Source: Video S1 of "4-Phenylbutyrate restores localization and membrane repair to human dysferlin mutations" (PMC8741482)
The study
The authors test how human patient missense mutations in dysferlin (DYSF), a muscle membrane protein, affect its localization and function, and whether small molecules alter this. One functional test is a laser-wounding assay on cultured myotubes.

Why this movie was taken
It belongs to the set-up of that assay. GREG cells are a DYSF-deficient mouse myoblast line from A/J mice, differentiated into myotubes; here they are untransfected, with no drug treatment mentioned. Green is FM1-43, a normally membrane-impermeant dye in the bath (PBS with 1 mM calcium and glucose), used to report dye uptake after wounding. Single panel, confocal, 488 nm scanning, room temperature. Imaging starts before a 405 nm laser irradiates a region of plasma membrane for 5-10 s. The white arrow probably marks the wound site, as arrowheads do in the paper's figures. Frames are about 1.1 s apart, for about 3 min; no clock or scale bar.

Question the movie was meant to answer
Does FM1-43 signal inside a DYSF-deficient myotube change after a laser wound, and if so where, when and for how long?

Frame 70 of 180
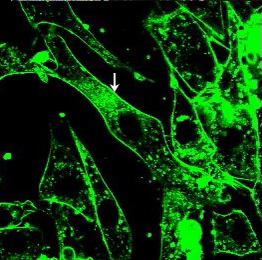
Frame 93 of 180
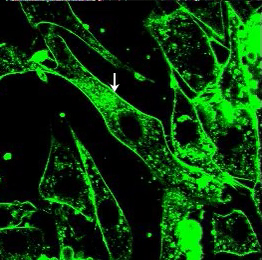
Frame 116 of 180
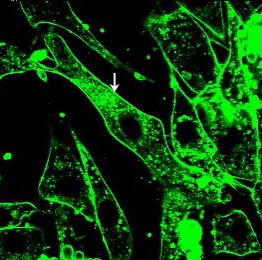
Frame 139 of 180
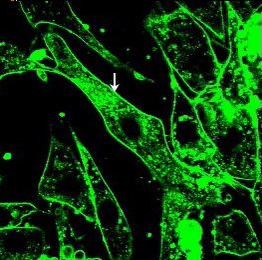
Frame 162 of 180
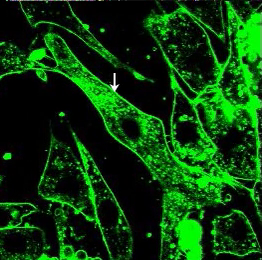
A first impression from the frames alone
The nucleus nearest the wound appears to shrink while dye uptake continues. Seen: the dark oval gets progressively smaller and more tightly rimmed from frame 70 to 180. The earlier notes put the loss at about a third of its area. Dark nuclei in neighbouring cells do not shrink comparably, and the fibre around it stays as wide. Inference: sustained calcium or ion entry could condense chromatin or change nuclear osmotic balance before the cell fails, making this an early sign of injury separate from dye entry. Alternatives: stained ER crowding over the nuclear edge, or a different optical section through an ovoid nucleus.

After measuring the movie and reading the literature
Nucleus outline shrinks in some leaky wounded muscle cells
In two of three laser-wounded muscle cells that filled strongly with dye, the dark outline of the nucleus lost about a third of its area in under two minutes, but how much depends on where the edge is drawn, and single optical slices cannot show whether the nucleus lost volume, became rounder, shifted in focus or was only masked by late staining around it.

The deciding test comes first: nuclear volume, with a DNA or lamina label in z-stacks, cannot be measured in these single-plane, dye-only movies. Whether the nucleus shrinks is therefore untested; what is seen is a smaller dark outline.

In the untransfected dysferlin-deficient myotube, FM1-43 spreads after the wound and outlines a dark oval, presumably a nucleus. Its half-rim contour falls from 619 to 400 px2 between frames 71-80 and 171-180, ratio 0.65. Drift does not explain it, and brightening early frames threefold gives 578, not 413. But the loss depends on the edge level: ratios are 0.57, 0.66 and 0.82 at 30, 50 and 70%. The steepest gradient moves little, 0.88, and brightening reproduces that. The edge softens. Staining creeping towards a fixed nucleus is thus a serious rival. The cell is not constant in width; it swells. Three unwounded neighbours give 0.99, 0.87 and 0.89, so roughly a tenth may be lost without a wound.

Of five other movies opened, one clearly repeats it. In Video S6 (L1341P), area falls by 0.64, equally at three levels, with steady edge width and both axes shortening. It also has saturation around the nucleus, and the brightening control was not run there. Video S3, another strongly filling L1341P cell, gives 0.92: a counterexample. Two weakly filling wounded cells give 0.89 (wild type) and 0.97 (4-PBA, late frames only), against 0.74 and 0.82 for the main cell and Video S6 over those late frames. So 2 of 3 strongly filling cells show it and 0 of 2 weakly filling cells do, with filling judged by eye. This is too few to tie it to repair.

I favour a real in-plane contraction (60%), more probably rounding or a focal shift in a swelling cell than volume loss. Calcium or osmotic causes are untested.

The source paper marks wounds and plots dye in Figs 4, S8, S9 and S10; its searched text and legends do not discuss it. The nearest paper opened, PMC12807876, reports nuclear shrinkage in critically stressed cells over tens of minutes to hours, and a faster regulatory volume decrease. What may be new is only the setting and speed, in two myotubes.

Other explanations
1) Late staining of perinuclear membranes, out-of-focus haze or saturation filling in toward a fixed nucleus: about 40%. For: softening edge and level dependence in the main movie, steepest-gradient loss matched by brightening, saturation in Video S6. Against: equal loss at three levels in Video S6. Brightening on its own does not give the half-rim loss.
2) A flattened nucleus rounding at constant volume, or the plane sliding off an ovoid nucleus in a swelling cell: about 38%. For: both in-plane axes fall in Video S6, and the main cell widens. Against: no height measured; in Video S6 height would need to rise about 1.5-fold after frame 71.
3) True volume loss by chromatin compaction or colloid-osmotic water withdrawal: about 22%. For: fits the equal-level contraction in Video S6. Against: no volume, DNA or calcium signal, and one strongly filling cell of three does not show it.
4) Lateral drift: excluded.

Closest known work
PMC12807876 (opened in passages) is nearest: continuous nuclear shrinkage with ER vesiculation in critically stressed U2OS cells, from about 40 min after ML162 and over hours under osmotic stress; it also states a faster, minutes-long nuclear volume decrease during regulatory volume decrease. Same: nuclear contraction in injured cells. Differs: those cells were not laser-wounded myotubes, and around zebrafish wounds cells and nuclei swell. Left as possibly new: an in-plane contraction within about two minutes in 2 laser-wounded myotubes. PMC4284736 (opened in passages): pyknotic nuclei in photodynamic necrosis of HeLa cells; no time course seen in the passages read. Abstracts only: PMC9410708, osmotic control of nuclear size; PMC10329692, nuclear condensation with blebbing; PMC8877144 and PMC4639325, membrane wounding in muscle cells or dysferlinopathy fibroblasts. I found no paper measuring nuclear area in laser-wounded myotubes, in 10 or fewer keyword searches.

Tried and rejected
Fixed-threshold areas, e.g. 375 to 187 px2 at grey level 15 (0.50), exaggerated by brightening. Off-centre first areas and kymographs. Misplaced first WT contours, recentred. Mis-seeded spindle neighbour. Video S7 frames 71-90, where the contour fails and the 0.71-interval ratio of 1.49 is meaningless. Flow at r=12 px, which edge filling may drive. Dropped on review: the general claim that leaky cells shrink and repaired cells do not, since Video S3 contradicts it and groups are 3 and 2 cells; and distance from the wound as the reason for Video S3, since it is untested.

